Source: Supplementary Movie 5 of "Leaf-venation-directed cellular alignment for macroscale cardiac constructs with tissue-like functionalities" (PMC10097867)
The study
The authors cast cells mixed with fibrin hydrogel into silicone (PDMS) substrates carrying a network of microchannels copied from leaf veins (a primary channel and many branch channels), treated so that cells and gel do not stick to the walls. They test what this does to the organisation and function of the resulting tissue.

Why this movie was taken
It belongs to the part using human cardiomyocytes derived from induced pluripotent stem cells (hiPSC-CMs), here after 2 days of culture in the channels. No drug or electrical stimulation is mentioned for it. It is a single panel of transmitted light (bright-field, inverted microscope), with no fluorescent marker, so colours report no molecule. Scale bar 500 µm. No clock is printed; the methods give 100 frames per second for videos used in motion analysis, but whether this file plays in real time is not stated, and many of its frames are repeats.

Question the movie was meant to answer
Does the tissue in the channels move at this stage, and if so, where, how often, and how are movements in different parts of the field related in time?

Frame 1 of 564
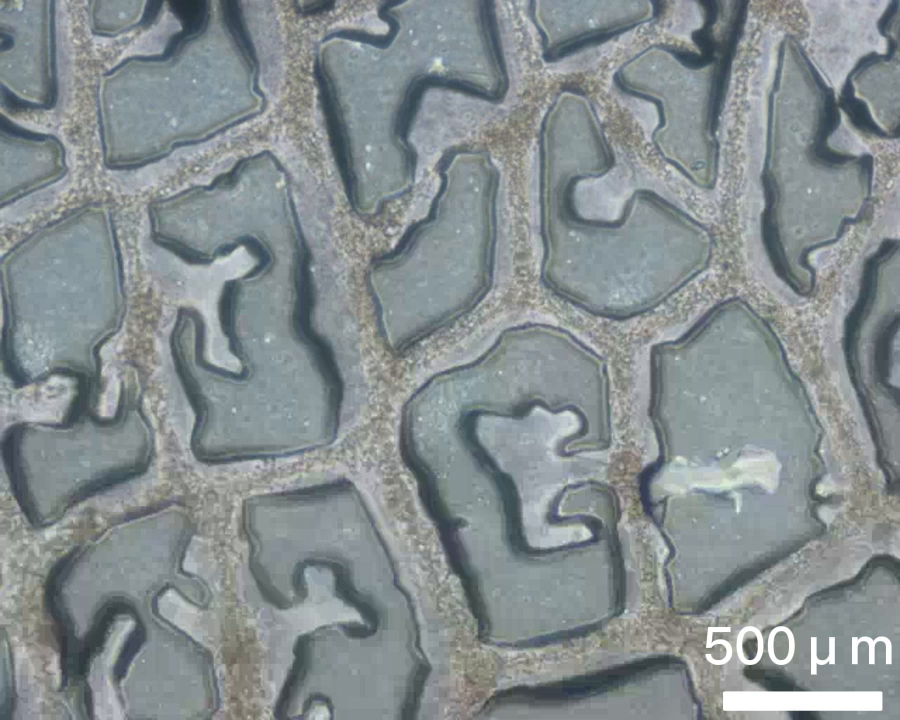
Human iPSC-derived cardiomyocytes in fibrin have gathered into a continuous, net-like tissue that follows the leaf-vein channels around the smooth PDMS islands. The cells make up the granular strands, roughly 100 µm wide, that meet at junctions. Clear margins separate many strands from the walls, and the blind-ended side branches look nearly empty of cells. This fits cells pulling on a fibrin gel that cannot stick to the walls, so that it compacts toward the channel midline and withdraws from dead ends, although uneven filling at casting could also contribute.

In cardiomyocytes generally, an action potential admits calcium through L-type channels, further calcium is released from the sarcoplasmic reticulum, and myosin pulls on actin until calcium is pumped away again. hiPSC-CMs often fire spontaneously, and gap junctions pass current between neighbours, so a connected strand can beat as one. At day 2 after casting, the cells may still be rebuilding these contacts. The movie therefore asks whether strands contract without pacing, and whether distant strands move together, in sequence or independently.

The tissue is already physically continuous across most junctions, but the grains remain distinct and I cannot resolve aligned fibres or sarcomeres. A single frame cannot show whether it is beating, and physical continuity does not prove electrical coupling.

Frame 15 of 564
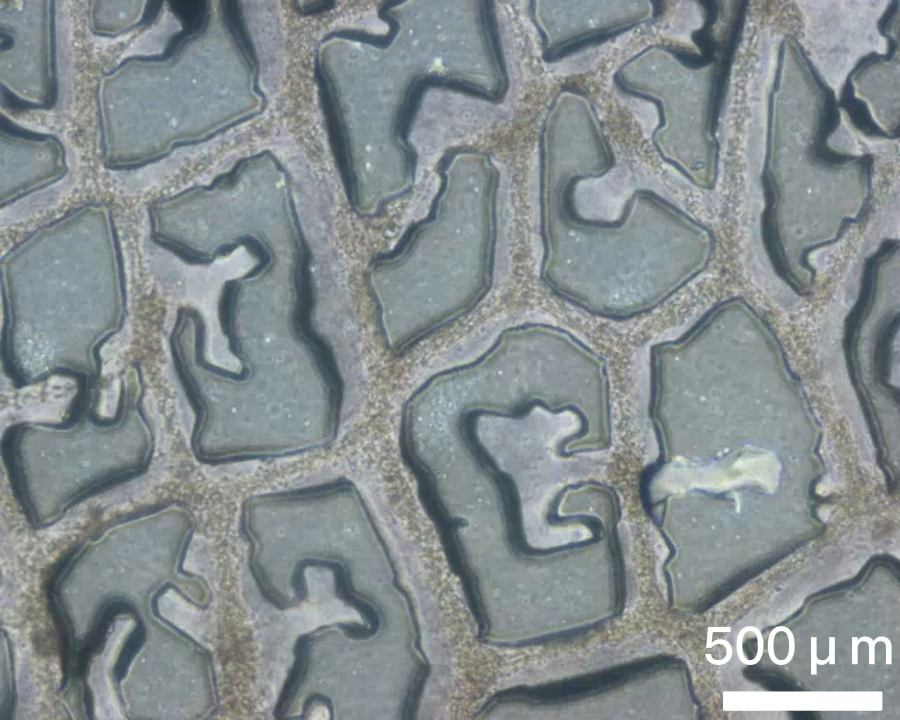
The cardiomyocyte network beats within this interval, without pacing. By frame 6 the tissue around the lower-left crossing, where four strands meet, has shifted about 15 to 25 µm toward the left edge of the field, and the strand flanking the large right-hand island has moved about 25 µm the same way, while the PDMS stays put. By frame 9 the node has swung back about 10 µm beyond its starting place and holds there, whereas the right-hand strand is still displaced by about 20 µm in the current frame.

Spontaneous calcium release probably engages myosin in many cells, so strands shorten and drag their neighbours through the fibrin. The strand between the two left-hand islands and the lower arm of the crossing both shorten by about 2% at frame 6. Whole strands glide over the walls, as the non-stick treatment should allow.

The two sides share a contraction but do not recover together. The right side may have been activated later, or may relax more slowly; one beat cannot separate these, and electrical coupling is untested.

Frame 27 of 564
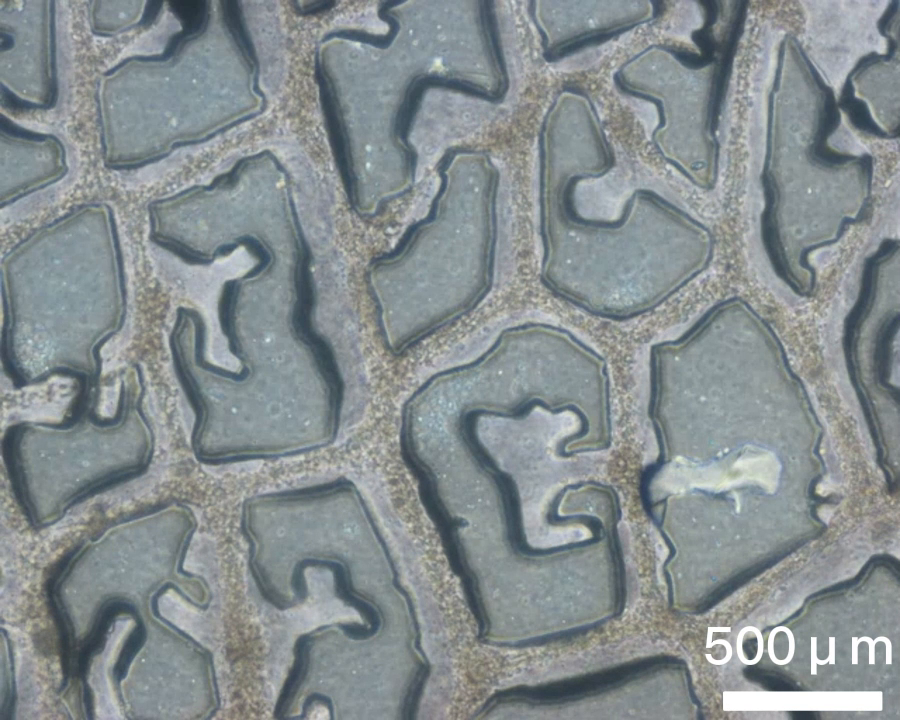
The cardiomyocytes on the right side relax here, while tissue on the left is still being pulled. The strand flanking the large right-hand island returns by about 20 µm and is back near its starting place by the current frame. Over the same interval the lower-left node moves a further 15 µm toward the centre of the field by frame 22, and the strand between the two left-hand islands swings sideways across its channel before both begin to recoil.

The arms of the crossing show why the node moves. At frame 22 its left arm is about 3% longer than at rest, while the stretch from the node to the junction at mid-field is about 2% shorter. The left-hand cells have probably already let go, with calcium falling and myosin releasing actin, while cells nearer the centre still shorten and haul the node toward them. A junction thus reports the balance of tension between its arms.

Staggered contraction along the net explains this better than one simultaneous twitch, because a twitch shared equally would leave opposing arms balanced. Conduction or separate rhythms could produce the stagger.

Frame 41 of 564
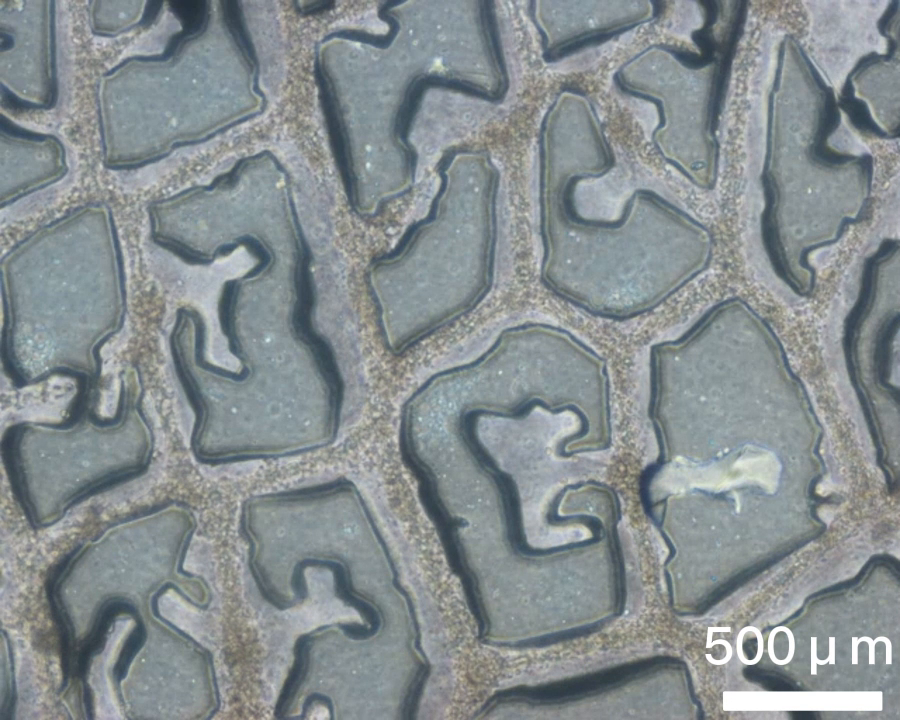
The cardiomyocyte network recoils toward rest. The lower-left node, about 15 µm from its resting place at the start, comes back to within about 3 µm, and the strand between the two left-hand islands loses most of its 20 µm sideways displacement. The strands around the large right-hand island now lie within a few micrometres of where the movie began.

This return is slower than the contraction before it: the outward stroke fitted between successive images, whereas recoil is spread over several. In cardiomyocytes generally, shortening is driven by a rapid release of calcium, while relaxation waits for pumps and exchangers to clear it and for myosin to detach. Stretched fibrin and neighbouring cells probably supply the restoring force, since a relaxed cell does not push.

The return also shows that the movement is elastic. Gel compaction would leave the tissue displaced, but here strands slide tens of micrometres over the non-stick walls and come back. Each loop encircles a rigid island, yet the spare width of the channels lets strands shift sideways as well as along their length.

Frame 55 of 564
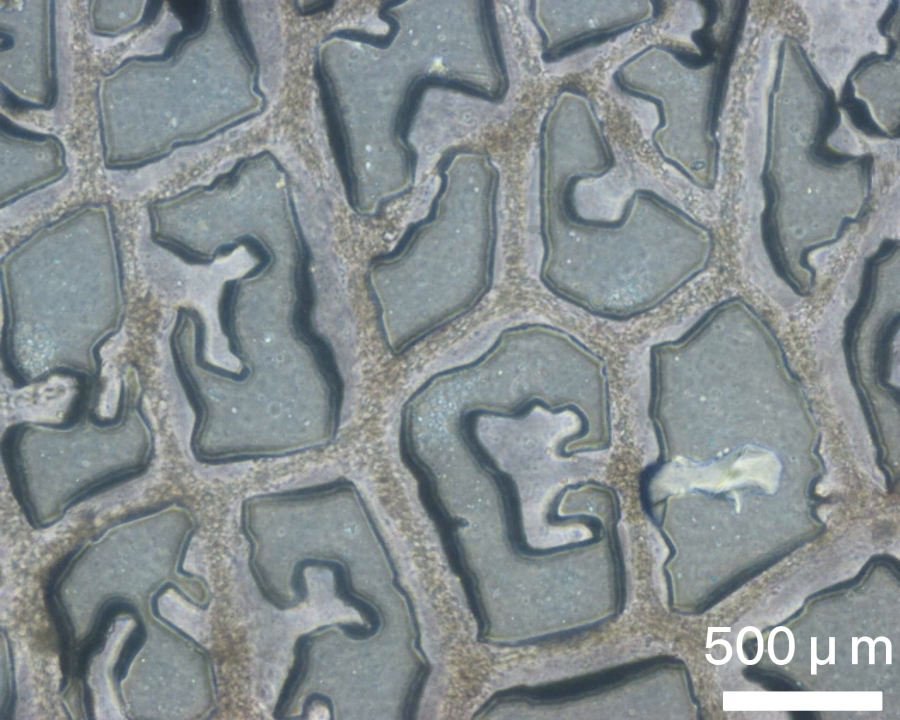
The cardiomyocytes rest briefly and then begin a second beat, with the left side leading. The network is back near its resting layout at frame 47. At frame 52 the lower-left node has jumped about 31 µm toward the left edge of the field and its right arm about 38 µm, while the strand flanking the large right-hand island has moved only about 6 µm. By the current frame that strand has followed by about 24 µm, the strand above the island has been drawn some 20 µm along its length toward it, and the crossing has already started back.

The softening of cell grain in the crossing reflects this motion, because the PDMS edges stay sharp. Myosin probably shortens the left-hand tissue first and the right-hand tissue soon after.

The order matters. Pulling through a taut net should reach distant strands almost at once, so a right side that lags until the left is turning back favours activation spreading from left to right. Slack strands could also delay a pull, and two regions with similar rhythms could fall in this order by chance, so more beats are needed.

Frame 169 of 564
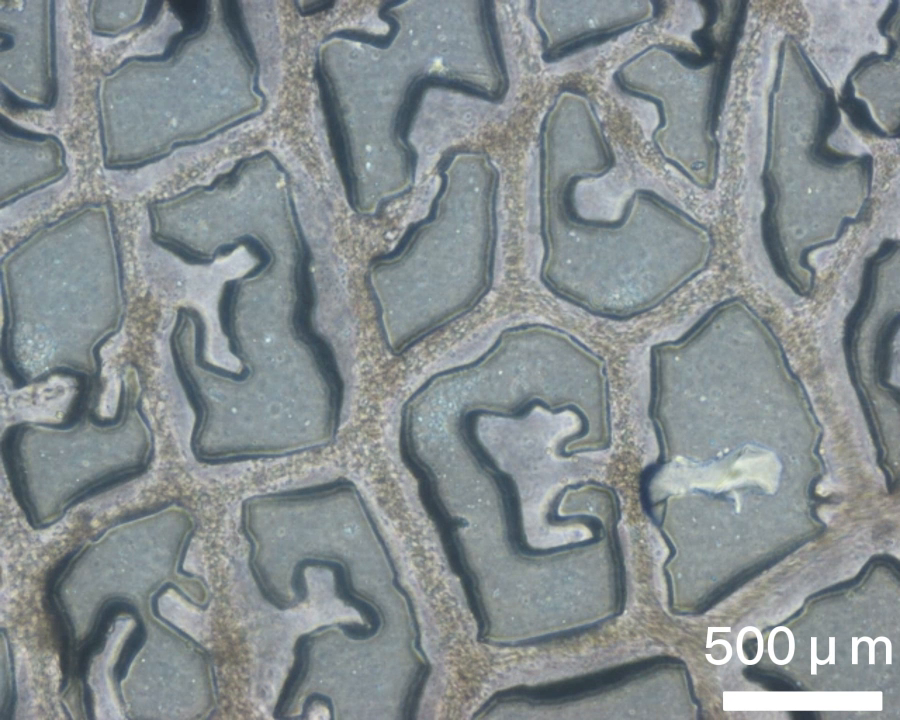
The cardiomyocytes beat steadily through this interval, finishing the second contraction, completing a third and starting a fourth. Each time the lower-left crossing moves toward the left edge of the field, swings back past rest, and settles slowly; onsets there near frames 52, 102 and 156 put beats about 50 file frames apart. Between beats the network regains the same layout, as around frames 98 and 150.

The fourth beat separates left from right clearly. By frame 156 the right arm of the crossing is streaked lengthwise and has moved about 16 µm, reaching about 38 µm in the image shown from frame 163 to now, while the strands at the right have moved less than about 10 µm. They are now streaked themselves, so they are just gathering speed as the left side reaches its extreme.

Spontaneous pacemaker-like firing probably sets the rhythm, with calcium release engaging myosin in each region in turn. The same left-first order in this and the second beat favours activation travelling through the net over chance agreement between separate patches, although contraction alone does not report voltage.

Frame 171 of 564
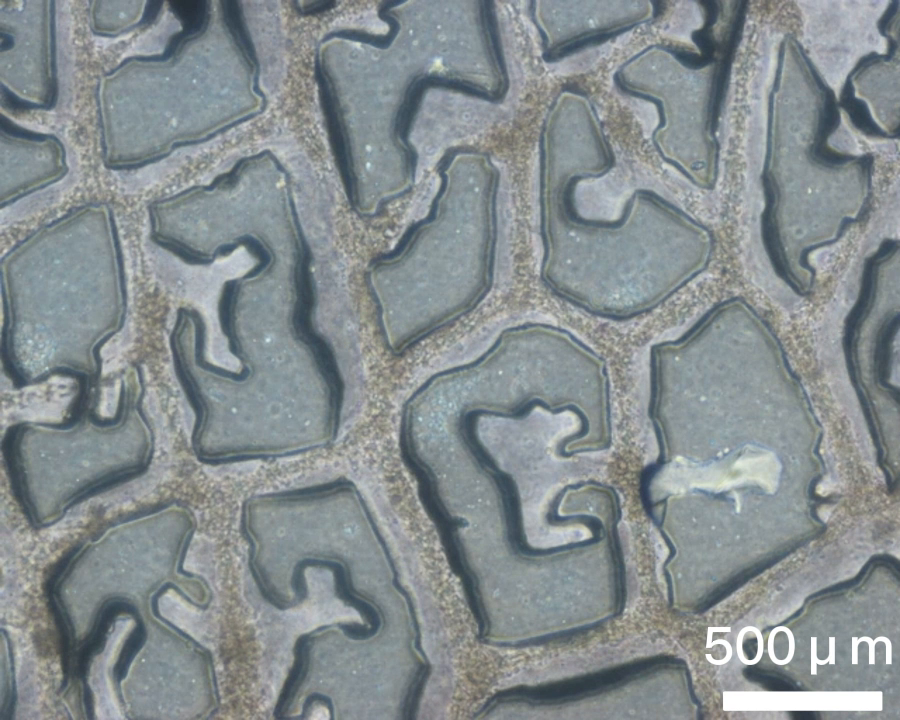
The two sides of the cardiomyocyte network now move in opposite directions. The lower-left node, held about 31 µm toward the left edge of the field at frame 169, has returned and overshot its resting place by about 10 µm. Meanwhile the strand flanking the large right-hand island has been drawn leftward from about 7 to 18 µm from rest, and the strand above it has been pulled along its length toward the island by about 15 to 20 µm. The right-hand grains are distinct again, so that tissue has slowed near its own peak.

This is hard to explain by one region simply dragging the rest: if the left were pulling the right, both should return together. More likely the right-hand cells have now released calcium and are shortening while the left-hand cells let go, and the stretched net carries the crossing back toward the tissue still contracting.

The change looks abrupt because images are held for several frames, so the true time is longer than two file frames. The order is still left first, right after, consistent with conduction but not proof of it.

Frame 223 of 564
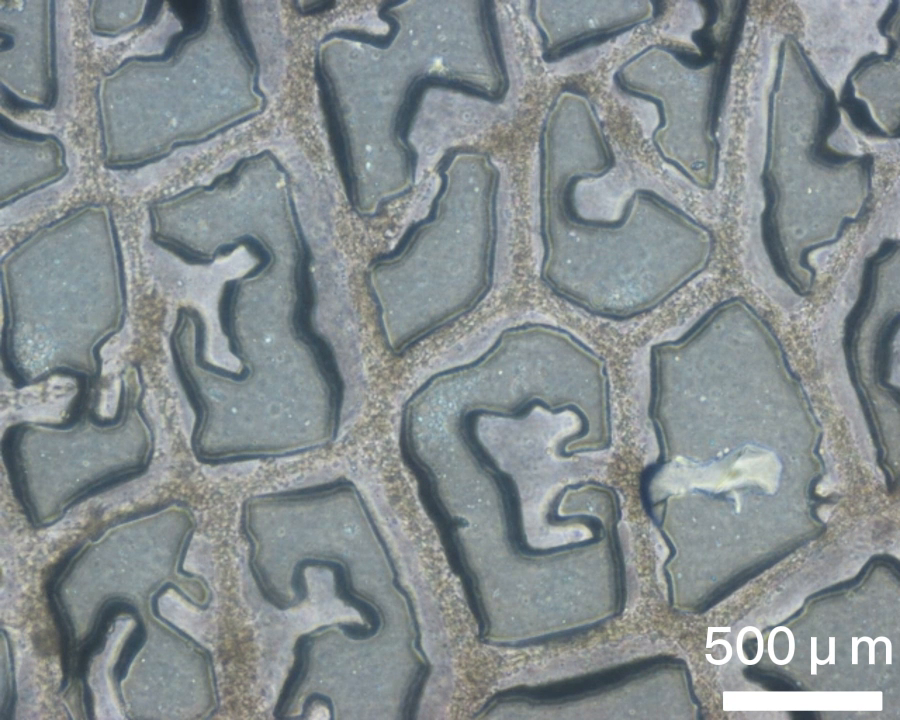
The cardiomyocytes finish the fourth beat, rest, and are well into a fifth. The right-hand strands return by about frame 188 and the whole net is close to its resting layout at frame 199. At frame 209 the lower-left node has moved about 18 µm toward the left edge of the field while the strand flanking the large right-hand island has not visibly left rest. By frame 216 that strand is displaced about 22 µm and the node is almost back. In the current frame the node has swung about 5 µm past rest and the strand between the two left-hand islands about 15 µm, with the right side still held.

The left again leads, by roughly seven to eleven file frames in a cycle of about 50. Activation probably enters or starts on the left and reaches the right while left-hand myosin is already releasing actin. The repeated order argues against independent patches, whose relative timing should drift.

The resting layout at frame 199 matches that before the beat, so the movement is elastic and reversible, with no sign of gel compaction on this timescale.

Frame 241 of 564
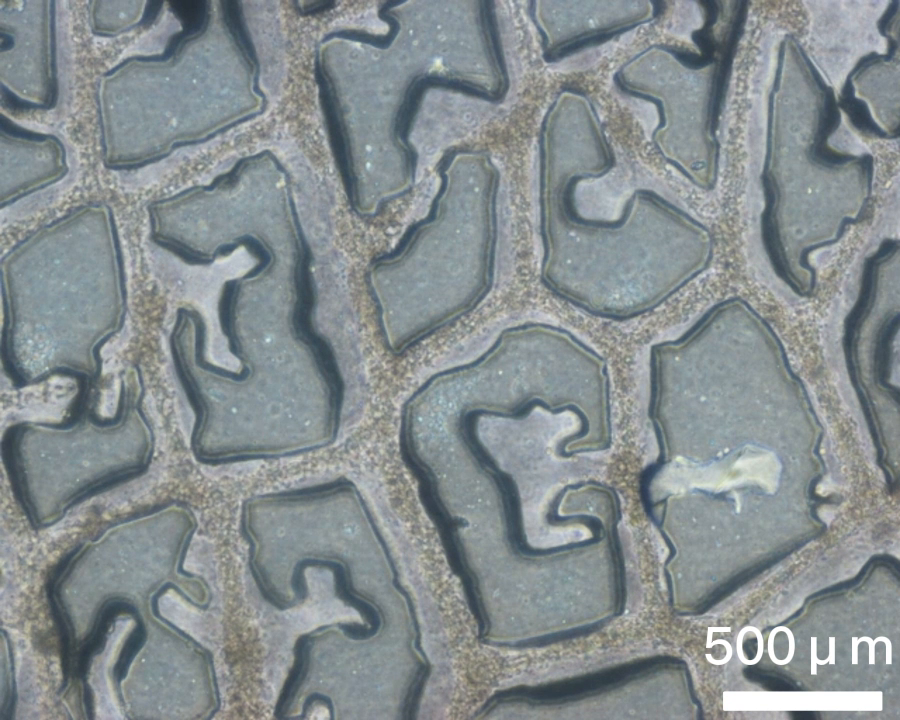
The cardiomyocytes complete the late part of the fifth beat rather than resting. By frame 234 the lower-left node has been carried about 20 µm past rest toward the centre of the field, and the strand between the two left-hand islands has swung nearly 30 µm, mostly sideways across its channel. The strand flanking the large right-hand island relaxes over the same frames from about 19 to 4 µm of displacement and is at rest by frame 240, while the node has recoiled to about 7 µm.

At the peak of this swing the left arm of the crossing is about 3% longer than at rest and the stretch from the node to mid-field about 2% shorter. The left-hand cells have probably relaxed and are being stretched by neighbours that still contract. Such stretching of early-relaxing tissue by later-contracting tissue is expected when activation is not simultaneous, and it spends part of each beat moving the net internally.

All regions then head back together, as calcium is cleared and stretched fibrin and cells recoil. The left is the last to settle, although it was the first to move.

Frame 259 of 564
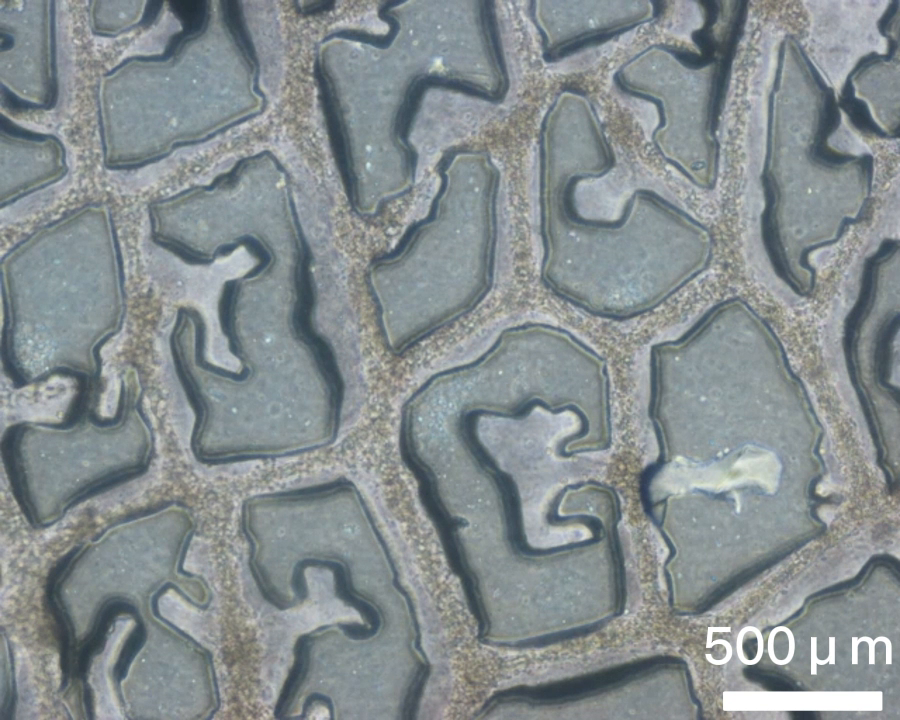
The cardiomyocytes relax fully and then start a sixth beat on the left. The lower-left node, still about 7 µm from rest at frame 241, settles to within a micrometre by frame 257, and the strand between the two left-hand islands does the same from about 10 µm. From frame 258 the node, its right arm and that left-hand strand have together moved about 7 µm toward the left edge of the field. The strands around the large right-hand island are still at rest.

The slow settling suggests diastole: calcium is being pumped away, few myosin heads hold actin, and pacemaker-like currents probably bring the membrane back toward threshold. The new movement comes about 53 file frames after the previous onset near frame 205, which fits a spontaneous, fairly regular rhythm.

The crossing moves as a unit instead of closing on its own centre, so the strongest pull now lies farther left, perhaps in tissue outside the field. The beat may therefore originate beyond what the movie shows, and the left side of the field would be the first part reached, not necessarily the pacemaker.

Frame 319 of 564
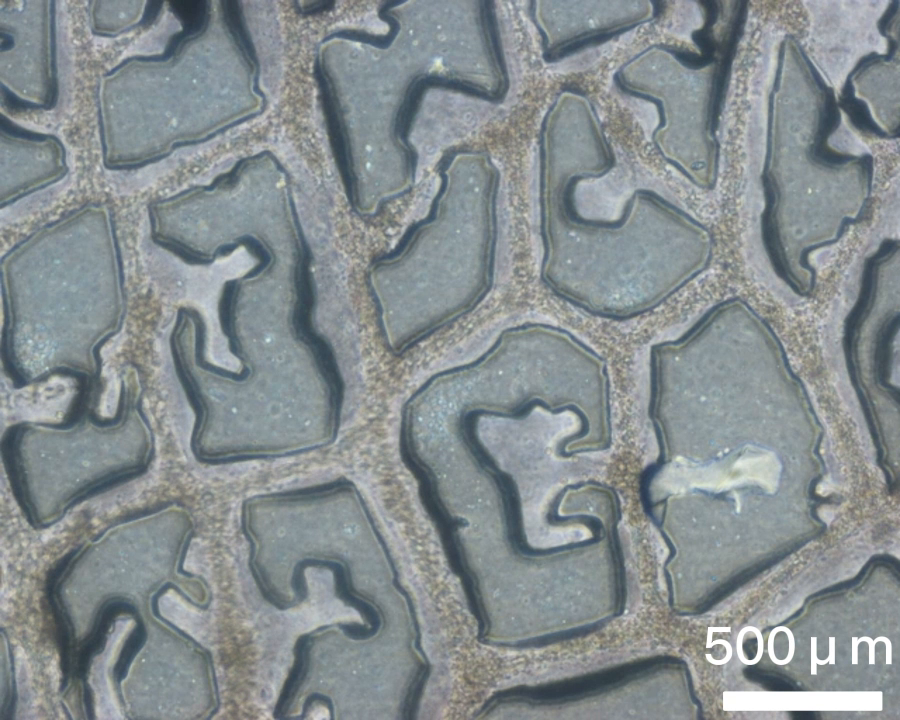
The cardiomyocytes complete the sixth beat, rest, and begin a seventh. The lower-left node moves about 17 µm toward the left edge of the field by frame 264 with the right side still at rest; by frame 267 its right arm has gone about 27 µm and the strand flanking the large right-hand island has followed by about 23 µm. At frame 275 the node is already 10 µm past rest in the other direction while the right side is still held. By frame 286 the node reaches about 20 µm past rest as the right side lets go, and the net is back at rest around frame 315.

In the current frame the crossing has again moved about 17 µm leftward, with its right arm streaked lengthwise, and the right-hand strands keep both their grain and their place. Their distinct look is therefore a real delay, not an absence of beating.

The sequence repeats that of earlier beats: leftward pull, swing back as contraction reaches the right, then slow elastic recovery. An excitation passing through gap-junction-coupled cells is the likeliest cause, although stretch passed from strand to strand could also trigger neighbours.

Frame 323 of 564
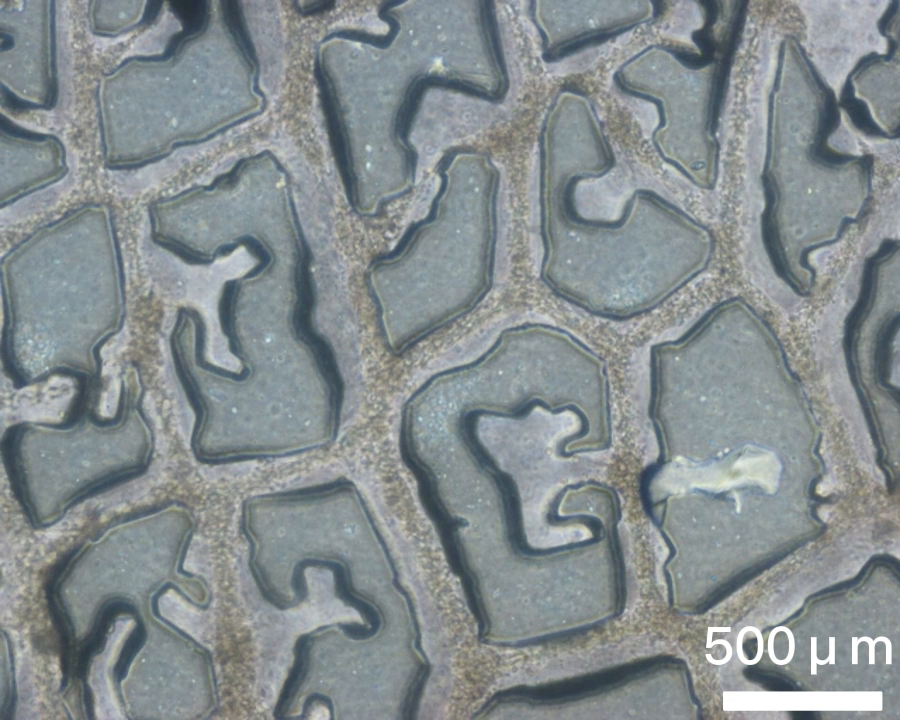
The contraction reaches the right side of the cardiomyocyte network while the left is already on its way back. The strand flanking the large right-hand island, at rest at frame 319, is now about 22 µm toward the left edge of the field, and the strand above the island has been drawn about 26 µm along its length toward it. Meanwhile the lower-left node has come back from about 17 to 3 µm, and the strand between the two left-hand islands has crossed its resting line.

The crossing does not move as one piece: its right and lower arms are still displaced by 10 to 14 µm. The tissue farthest left therefore returns first, consistent with relaxation following contraction across the net in the same order.

One image interval earlier the right side was still, so its contraction was fast. Together with the early return of the left, this suggests that right-hand cells have been activated in turn and are pulling for themselves. Passive dragging from the left should have begun when the left moved and ended when it returned. Calcium or voltage would be needed to show the excitation directly.

